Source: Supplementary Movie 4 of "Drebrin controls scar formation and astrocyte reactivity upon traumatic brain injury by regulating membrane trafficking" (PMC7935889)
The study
The authors work on drebrin (DBN), a protein that binds along the sides of actin filaments, in mouse astrocytes. They compare normal and Dbn knockout (Dbn-/-) astrocytes after injury, in the brain and in cultures wounded by a scratch with a pipette tip.

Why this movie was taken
It is a drug experiment on actin assembly. All three panels show cultured Dbn-/- cortical astrocytes expressing GFP-RAB8A (green), which reports where the membrane-trafficking GTPase RAB8A is. Left: cytochalasin D (label CytoD, 100 nM), a low dose that interferes with the start of new actin filaments but spares existing ones. Centre: CK-666 (label CK666, 100 µM), which inhibits the actin nucleator ARP2/3. Right: SMIFH2 (25 µM), which inhibits formins, another family of actin nucleators. Live confocal stacks; recording began right after the drug was added and lasted 30 min. No clock or scale bar is visible in the first and last frames.

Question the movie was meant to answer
Does the pattern of GFP-RAB8A in Dbn-/- astrocytes change over time with each drug, and do the three drugs differ?

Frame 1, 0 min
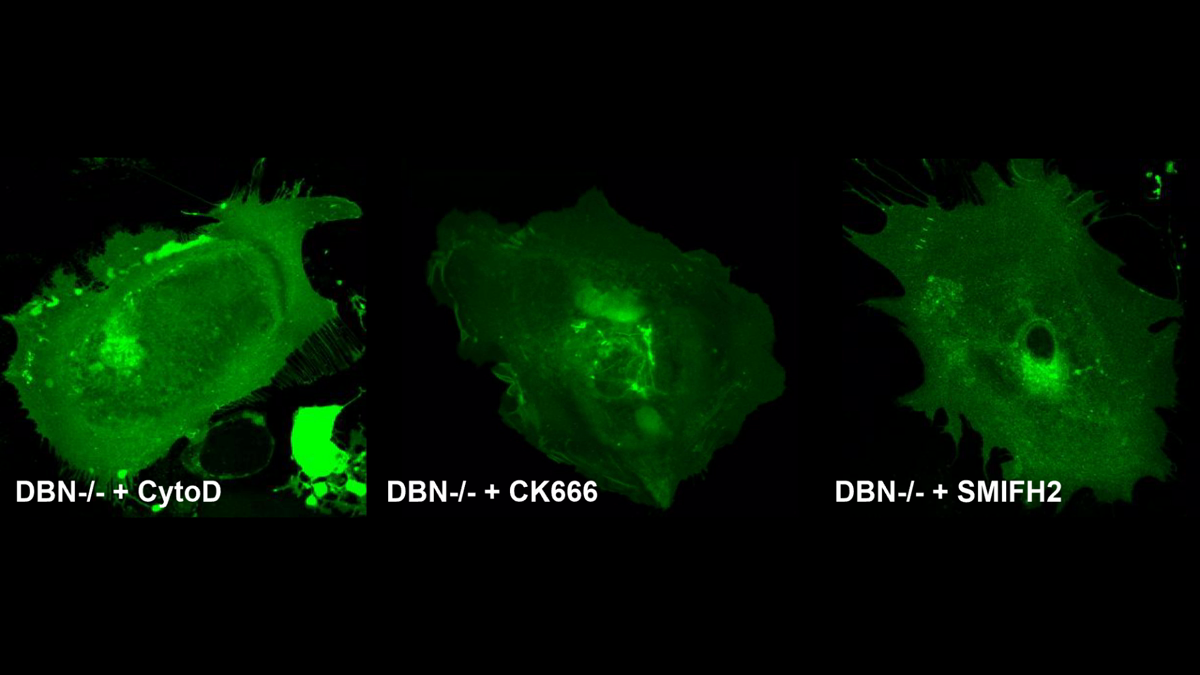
RAB8A is a small GTPase that cycles between a soluble, GDP-bound pool and a membrane-bound, GTP-bound pool. On membranes it helps route cargo from the recycling and Golgi region to the cell surface, and in other cells it often marks long endosomal tubules. Actin helps pull, support and cut such membranes. ARP2/3 builds branched networks and formins build unbranched filaments, while drebrin binds along filament sides and displaces other binders such as cofilin and fascin (PMC13443164). In a companion movie of this study, a wild-type astrocyte is full of long RAB8A tubules and an untreated Dbn-/- astrocyte has few, so the drugs ask whether actin assembly, and which nucleator, holds tubules back when drebrin is missing.

At drug addition, all three cells are well spread, with much GFP-RAB8A diffuse, probably largely cytosolic, plus a concentration deep in the cell. The CytoD cell has a clustered, punctate pool and bright patches along one margin; fine parallel strands on the opposite side, probably retraction fibres, show membrane still anchored to the substrate. In the CK666 cell, bright, partly elongated elements already surround the centre, so later tubules there would not necessarily be new. The SMIFH2 cell has a compact cap beside a dark oval, a nucleus or large vacuole, with a short beaded strand already leaving the cap and scattered puncta. With one main cell per drug, these starting differences probably reflect cell-to-cell variation.

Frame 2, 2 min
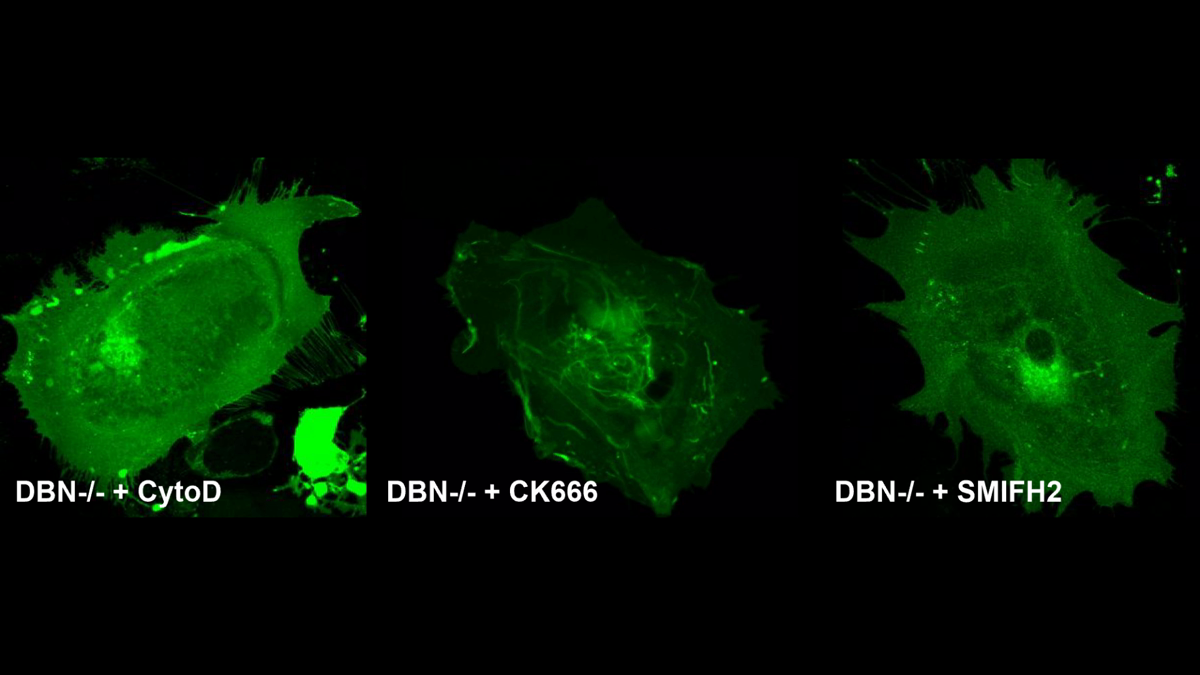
Within two minutes of ARP2/3 inhibition, RAB8A membranes in the CK666 cell show up as a tubular network. Long, curved, sometimes branched tubules now extend from the central elements to the periphery, where few were visible before. The whole-cell signal falls by almost a third and the image sharpens, so the focal plane probably moved; the dimming is therefore no evidence that RAB8A has shifted from cytosol to membranes, and some tubules may have been hidden at the start. A real response is still likely, because another Dbn-/- astrocyte of this study, imaged with labelled microtubules, also gains many tubules within minutes of CK-666, aligned with the microtubules. In other cells, losing endosomal branched actin lets motors keep pulling membrane into tubules that are not cut (PMC8047104), which probably applies here. Drebrin is absent, so these membranes can elongate without it. The cell also pulls in its margin, leaving a deeper notch and fine fibres behind, and a dark, vacuole-like space is now visible beside the centre.

The CytoD cell keeps its punctate cluster and marginal patches. The SMIFH2 cell keeps its cap, beaded strand and dark oval, all nearly unchanged, with no comparable network.

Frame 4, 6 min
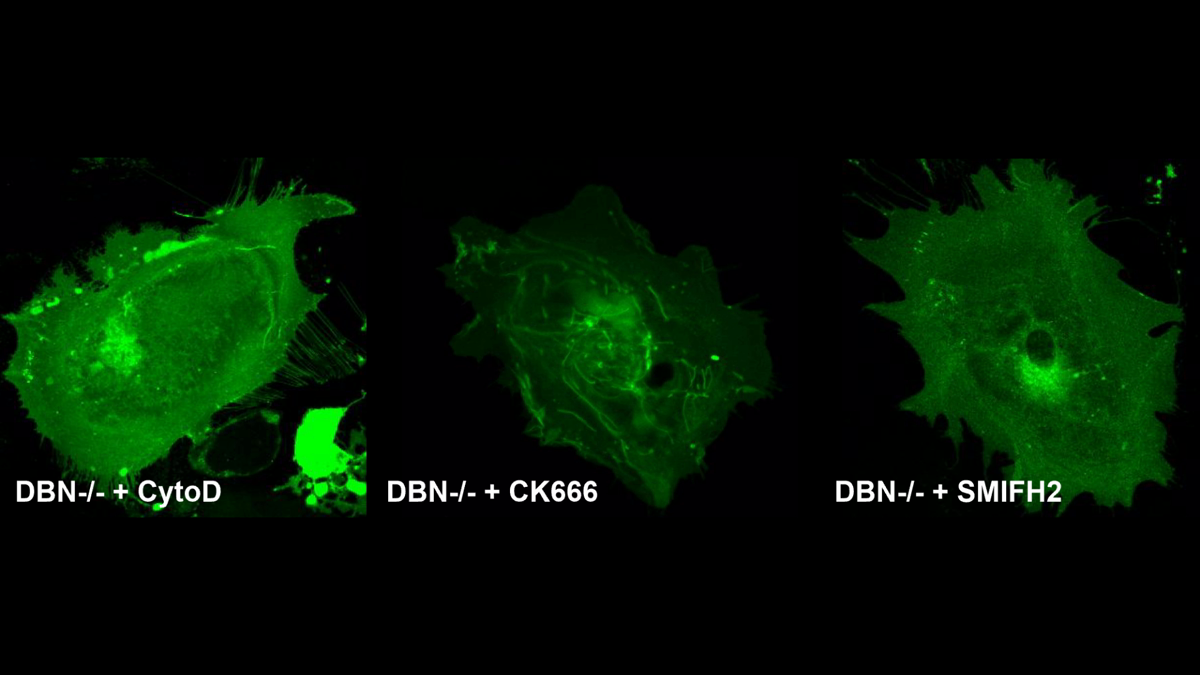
Low-dose cytochalasin D now begins to give RAB8A tubules too, later and far fewer than CK666. In the CytoD cell, thin, long tubules appear along the curved flank opposite the punctate cluster, barely hinted at two minutes earlier, and short elongated elements rise from the cluster. Reduced actin assembly probably leaves fewer filaments to constrain or cut these membranes, though a focus change could reveal existing ones. The margin draws back slightly on the fibre-bearing side, lengthening the exposed retraction fibres.

The CK666 network keeps turning over rather than growing steadily. The central elements and some long tubules persist, while beside the vacuole-like space a long tubule gives way to short, parallel, comb-like ones. Tubules are therefore still moving, and perhaps dividing, without normal ARP2/3 activity. Rounded lobes reshape the margin, possibly blebs or formin-driven protrusions.

The SMIFH2 cell keeps its cap and puncta, so formin inhibition has not triggered comparable tubulation.

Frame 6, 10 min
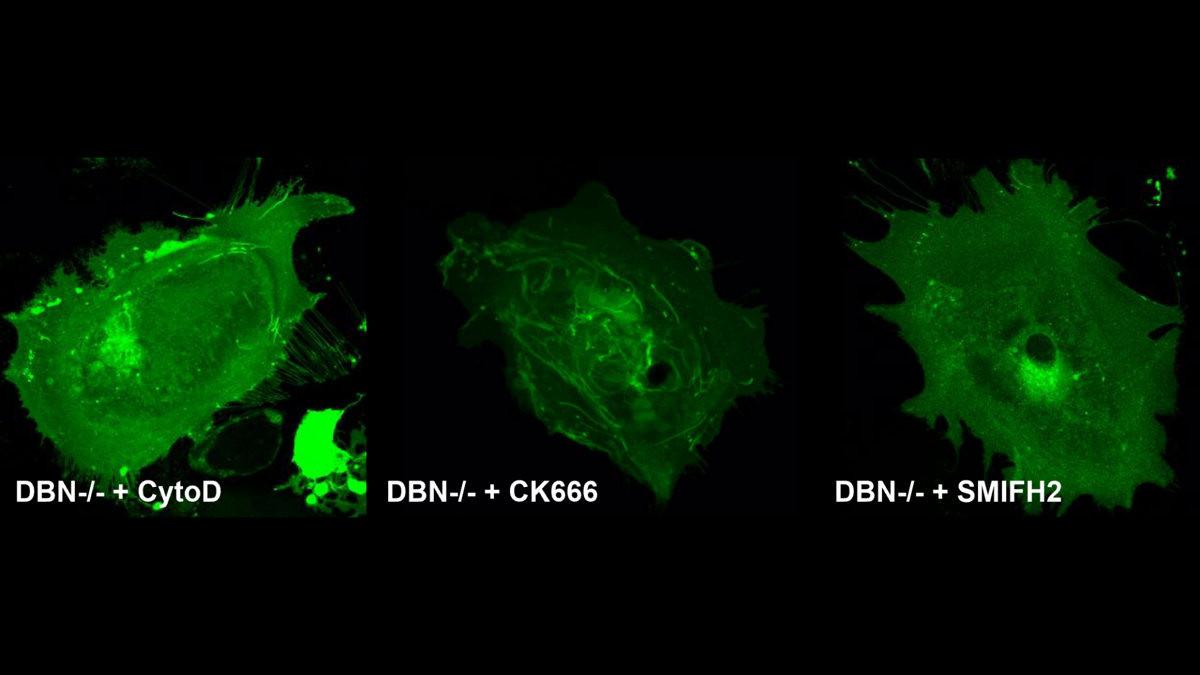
With ARP2/3 inhibited, the CK666 cell now lengthens and aligns its RAB8A tubules. Beside the central network, separate tubules give way to a long bundle of near-parallel ones, and others arc around the centre and the vacuole-like space. The comb-like tubules have gone, replaced by longer, curved ones. Shared paths suggest extension along microtubules, with elongation or fusion probably now outpacing cutting, though neither microtubules nor fission is labelled. Smooth lobes at one end of this cell swell and then pull back within about four minutes, which favours blebs over steady formin-driven protrusion.

The CytoD cell slowly adds to its sparse tubules: several now run together along the curved flank, and short, bent ones appear near the fibre-bearing side. Its punctate cluster persists, so most of this pool has not become tubular.

The SMIFH2 cell keeps its cap and puncta essentially unchanged, so ten minutes of formin inhibition still does not reproduce the CK666 response.

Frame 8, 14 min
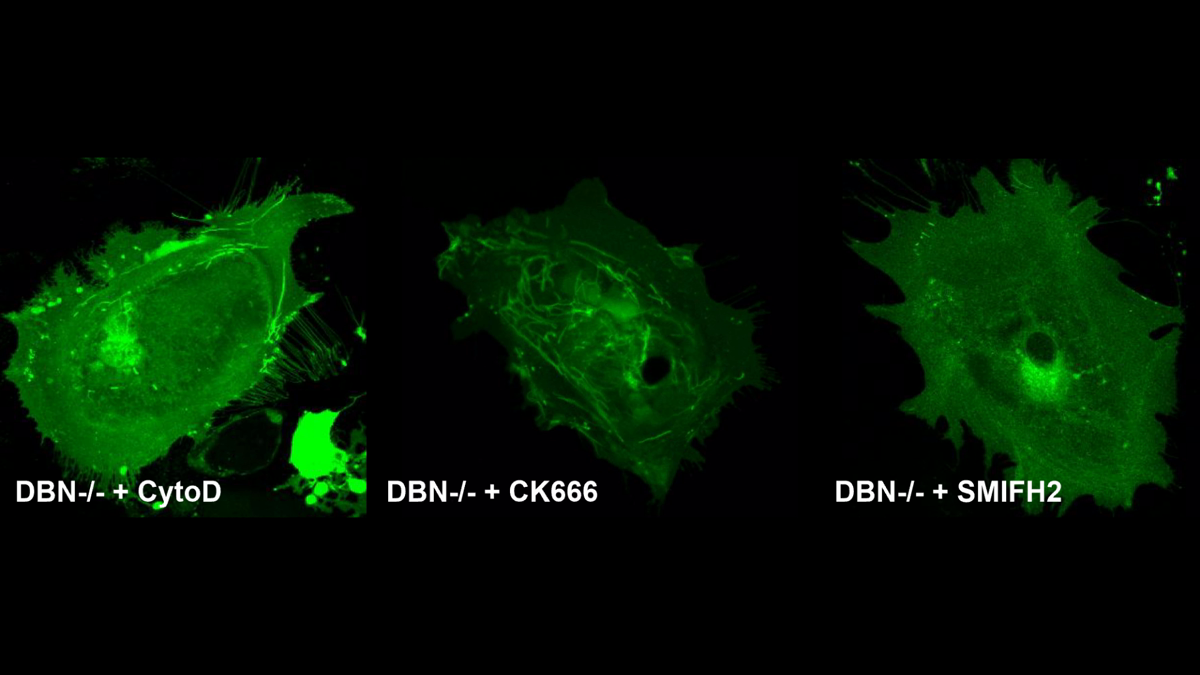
Under cytochalasin D, RAB8A tubules are now clearly lengthening. Several long ones run side by side along the curved flank, and a new long tubule follows the margin above the retraction fibres, where only short, bent pieces lay before. Growth along the cell contour suggests membrane drawn out on peripheral tracks, probably microtubules. The punctate cluster persists, with only a few short, curved tubules at its edge, so most of the new tubules may draw on other RAB8A membranes or the soluble pool.

In the CK666 cell, the network is still gaining tubules as it remodels: their total visible length rises by about a third in these four minutes. Branched, wavy tubules multiply on the side away from the vacuole-like space, while arcs around the centre fade. One peripheral tubule lengthens, then appears as shorter pieces, which would fit ARP2/3-independent fission, though parts may have left focus. Elongation therefore still outpaces any cutting overall. The vacuole-like space has enlarged, possibly by fusion or fluid uptake.

The SMIFH2 cell keeps its cap, puncta and the short beaded strand beside it, which flexes but does not grow into a network.

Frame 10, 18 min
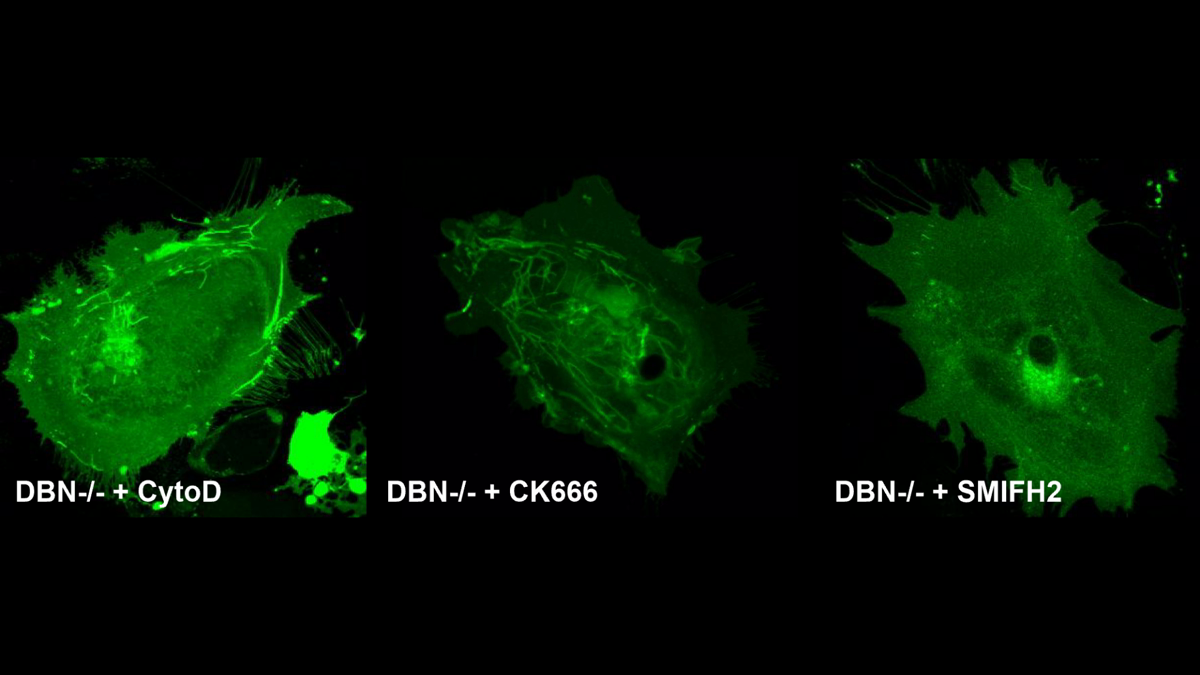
Under cytochalasin D, RAB8A membranes keep tubulating, and the punctate cluster now joins in strongly: the few short elements at its edge give way to several curved tubules that sprout from it and lengthen. The cluster is therefore probably one source of tubule membrane alongside other pools. Along the curved flank, tubules thicken into longer, partly joined strands, and a new one follows the margin below the retraction fibres. The gradual build-up is what slowly falling filament assembly might produce, though drug entry and effect were not measured.

In the CK666 cell, growth is levelling off and the network mainly rearranges. Fine tubules briefly span between a looped group and the central elements, then give way within about two minutes to separate strands, so connections form and break quickly. A small bright spot at one margin becomes a rod-like tubule reaching into a protrusion. The vacuole-like space shrinks and recovers, so its earlier enlargement was probably not steady growth.

The SMIFH2 cell still has only its cap, puncta and the short, curling strand beside it.

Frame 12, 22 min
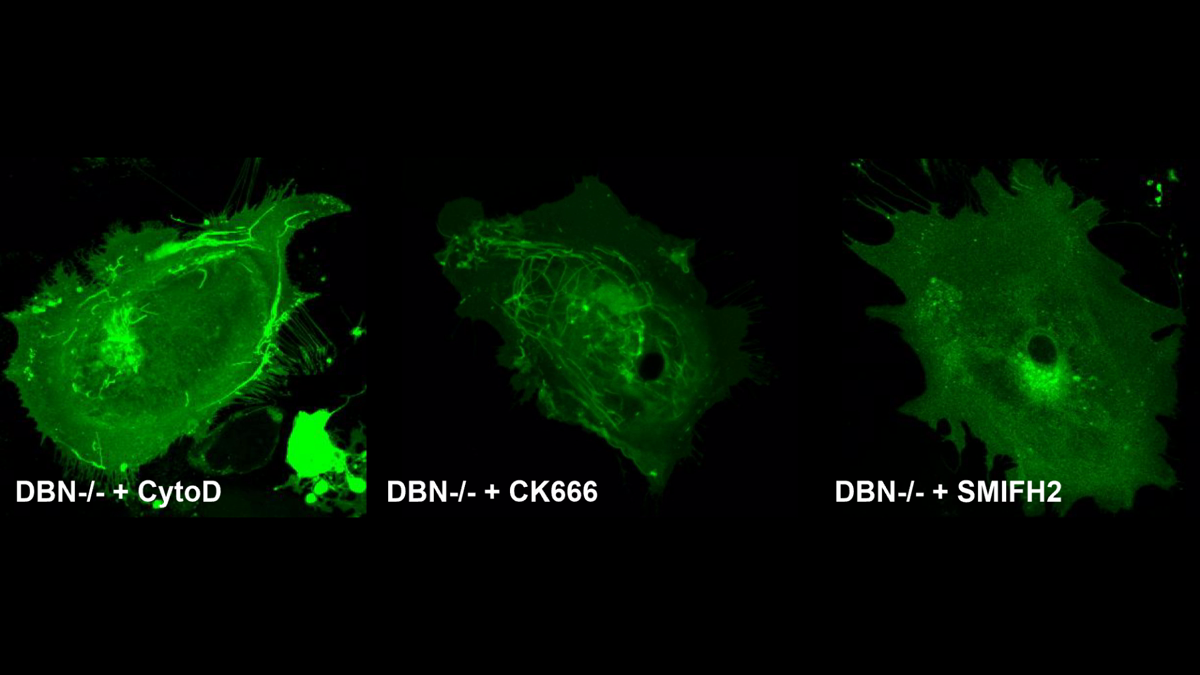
Under cytochalasin D, RAB8A tubules are now extending and linking up along the cell edge. Beside the retraction fibres, the tubule below first throws out loops, then straightens and lengthens until it nearly meets the one above. Another tubule grows into the pointed protrusion, and isolated tubules appear deeper in the cell. The central cluster stays bright as more tubules project from it, so tubulation is not visibly exhausting this pool. Probably motors keep drawing membrane out while weakened actin assembly limits its cutting, and some tubules may fuse.

In the CK666 cell, separate strands reorganise into an open mesh, and long arcs again sweep around the centre, so their earlier fading was temporary. The rod-like tubule in the protrusion has gone. A smooth, rounded lobe balloons at one end within two minutes, filled with diffuse RAB8A but no tubules, which again suggests a bleb.

The SMIFH2 cell's side strand shortens to a few joined beads; its whole-cell signal also steps down slightly, so a small focus or brightness change may exaggerate this. Its cap and puncta persist, still without a network.

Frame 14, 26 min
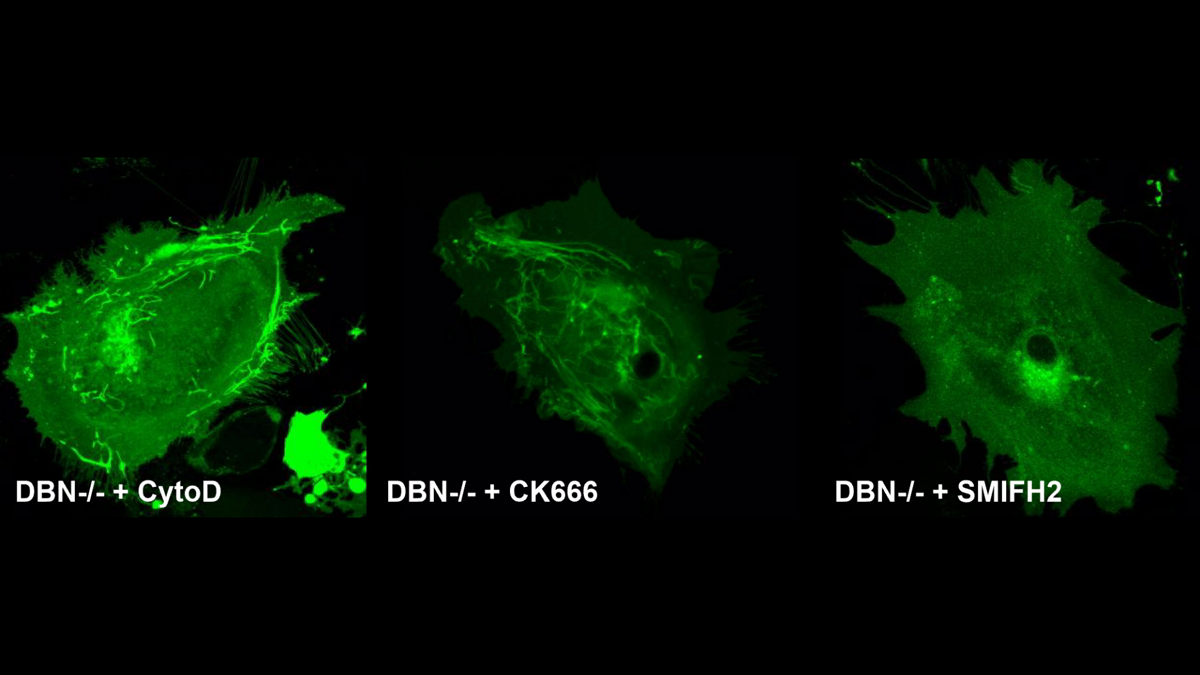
Under cytochalasin D, RAB8A tubules are still multiplying, but they are also breaking up and branching. The long tubule below the retraction fibres splays within two minutes into several shorter, near-parallel strands with side branches, and a separate piece is left along its former path. The tubule in the pointed protrusion shortens back toward the cell body. Some cutting therefore probably persists at this low dose, perhaps on surviving filaments, though detachment from tracks or loss of focus could look similar. Meanwhile more tubules project from the central cluster, and one along the far margin thickens and branches.

In the CK666 cell, the open mesh partly gives way to a tighter bundle running toward the lobed end and aligned strands along one flank, consistent with tubules gathering on shared tracks. The rounded lobe at that end does not collapse: it broadens within four minutes into a wide, smooth sheet with an angular edge, with small tubules at its base. It may have begun as a bleb and then spread into a protrusion, probably without much ARP2/3 activity. A new smooth lobe on the opposite margin contains short, curved tubules, so such lobes do not always exclude them.

The SMIFH2 cell is essentially unchanged, still without a network.

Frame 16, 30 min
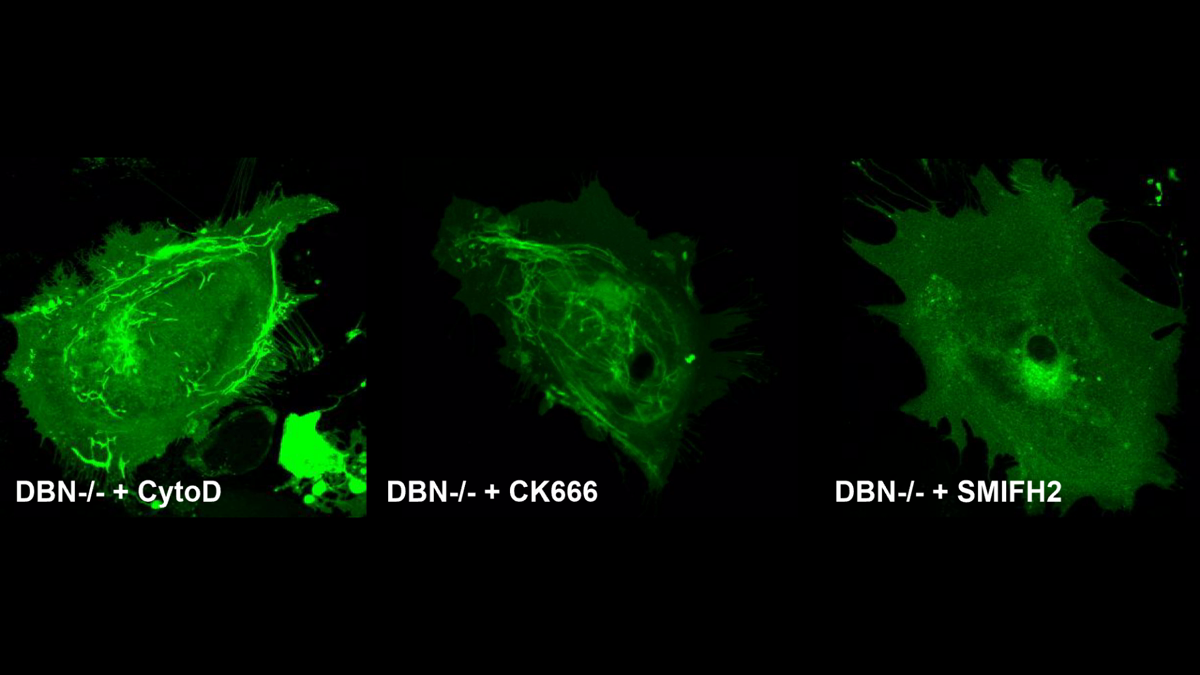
Under cytochalasin D, RAB8A tubules keep forming and dividing to the end. Inward of the retraction fibres, a small forked tubule gives way to two straight, near-parallel ones, then to a star-like group with short pieces around it. The isolated rod nearby splits into a longer and a shorter piece, which supports some remaining fission. Strands along the curved flank still lengthen, and total visible tubule length has roughly doubled since drug addition, so growth outpaces cutting overall. Meanwhile the cell has given up about a tenth of its spread area, nearly all on the fibre-bearing side.

In the CK666 cell, the bundle toward the lobed end persists, while long flank strands and new arcs around the vacuole-like space keep the network extensive but shifting, with no clear net gain. The tubule-containing lobe collapses, leaving bright membrane at the margin.

The SMIFH2 cell keeps its cap and puncta and gains no tubules. Without drebrin, RAB8A tubulation is thus rapid with ARP2/3 inhibition, gradual with cytochalasin D and absent with SMIFH2, which suggests that branched actin, more than formin-built filaments, limits these tubules. One main cell per drug, and no check here that SMIFH2 blocked formins, keep this tentative.

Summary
RAB8A on membranes directs cargo toward the cell surface and often marks tubular carriers. Motors on microtubules probably draw these tubules out, while actin supports, confines or cuts them. At 0 min, the three drebrin-deficient astrocytes hold RAB8A mostly as a diffuse pool and central clusters, with some elongated elements already in the CK666 cell. By 2 min of ARP2/3 inhibition, long tubules reach the periphery, though a focus change at that moment hides how many are new. After a pause, visible tubule length rises by about three quarters from 6 to 14 min, then levels off by about 18 min while the network remodels through an open mesh (22 min) and tighter bundles (26–30 min). Under cytochalasin D, thin tubules appear by 6 min, lengthen along the cell edge by 14 min, sprout strongly from the central cluster from 16–18 min and multiply to 30 min, roughly doubling visible tubule length with some breakage, as the fibre-bearing margin draws back. Under SMIFH2, RAB8A stays in its cap and puncta, with one short beaded strand present from the start that shortens late. Branched actin therefore probably limits tubulation when drebrin is missing.

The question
Yes: the RAB8A pattern changes over time with two drugs, and the three differ. CK666 gives the earliest tubulation (compare 0, 2 and 6 min), further growth to about 14–18 min, then turnover. Cytochalasin D gives gradual, cumulative tubulation (6, 14, 22 and 30 min). SMIFH2 gives none (0 against 30 min). In a companion movie of this study, an untreated Dbn-/- astrocyte stays poor in tubules for about 30 min beside a tubule-rich wild-type cell, so the drug responses look like a return of tubules rather than normal drift. The answer is still partial, because there is one main cell per drug, starting patterns differ and no vehicle-treated cell appears. The movie does not show actin or confirm that formins were blocked, and SMIFH2 also affects myosins (PMC8121067), so its result is weak evidence that formins are dispensable.

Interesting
First, a vacuole-like space is visible in the CK666 cell from 2 min, almost empty of GFP-RAB8A and changing size within minutes. It may be new or may have been hidden before the focus change. Vacuole-like structures also occur in Dbn-/- astrocytes given EGF without CK666, according to the study's movie legends, so drebrin loss may cause it rather than the drug. Fluid dextran and LAMP1 labelling, with vehicle controls, would test this. The SMIFH2 cell's dark oval keeps a nearly constant size and some signal inside, so it may be a nucleus; a DNA dye would settle it.

Second, cytochalasin D tubules build up along the cell contour, especially beside the retraction fibres. Peripheral microtubules may guide them, as they appear to do for CK-666 tubules in the study's microtubule movie, or the retracting margin may supply membrane. The location is clear, the cause a guess. Imaging microtubules with RAB8A under cytochalasin D, adding low-dose nocodazole and tracking surface-labelled membrane would separate these.

Third, tubules appear to split and reconnect despite ARP2/3 inhibition, suggesting that other machinery can cut them. I am only moderately sure, since crossing or focus shifts can mimic both. Fast volumetric imaging, photobleaching along single tubules and dynamin or EHD1 depletion would test this.

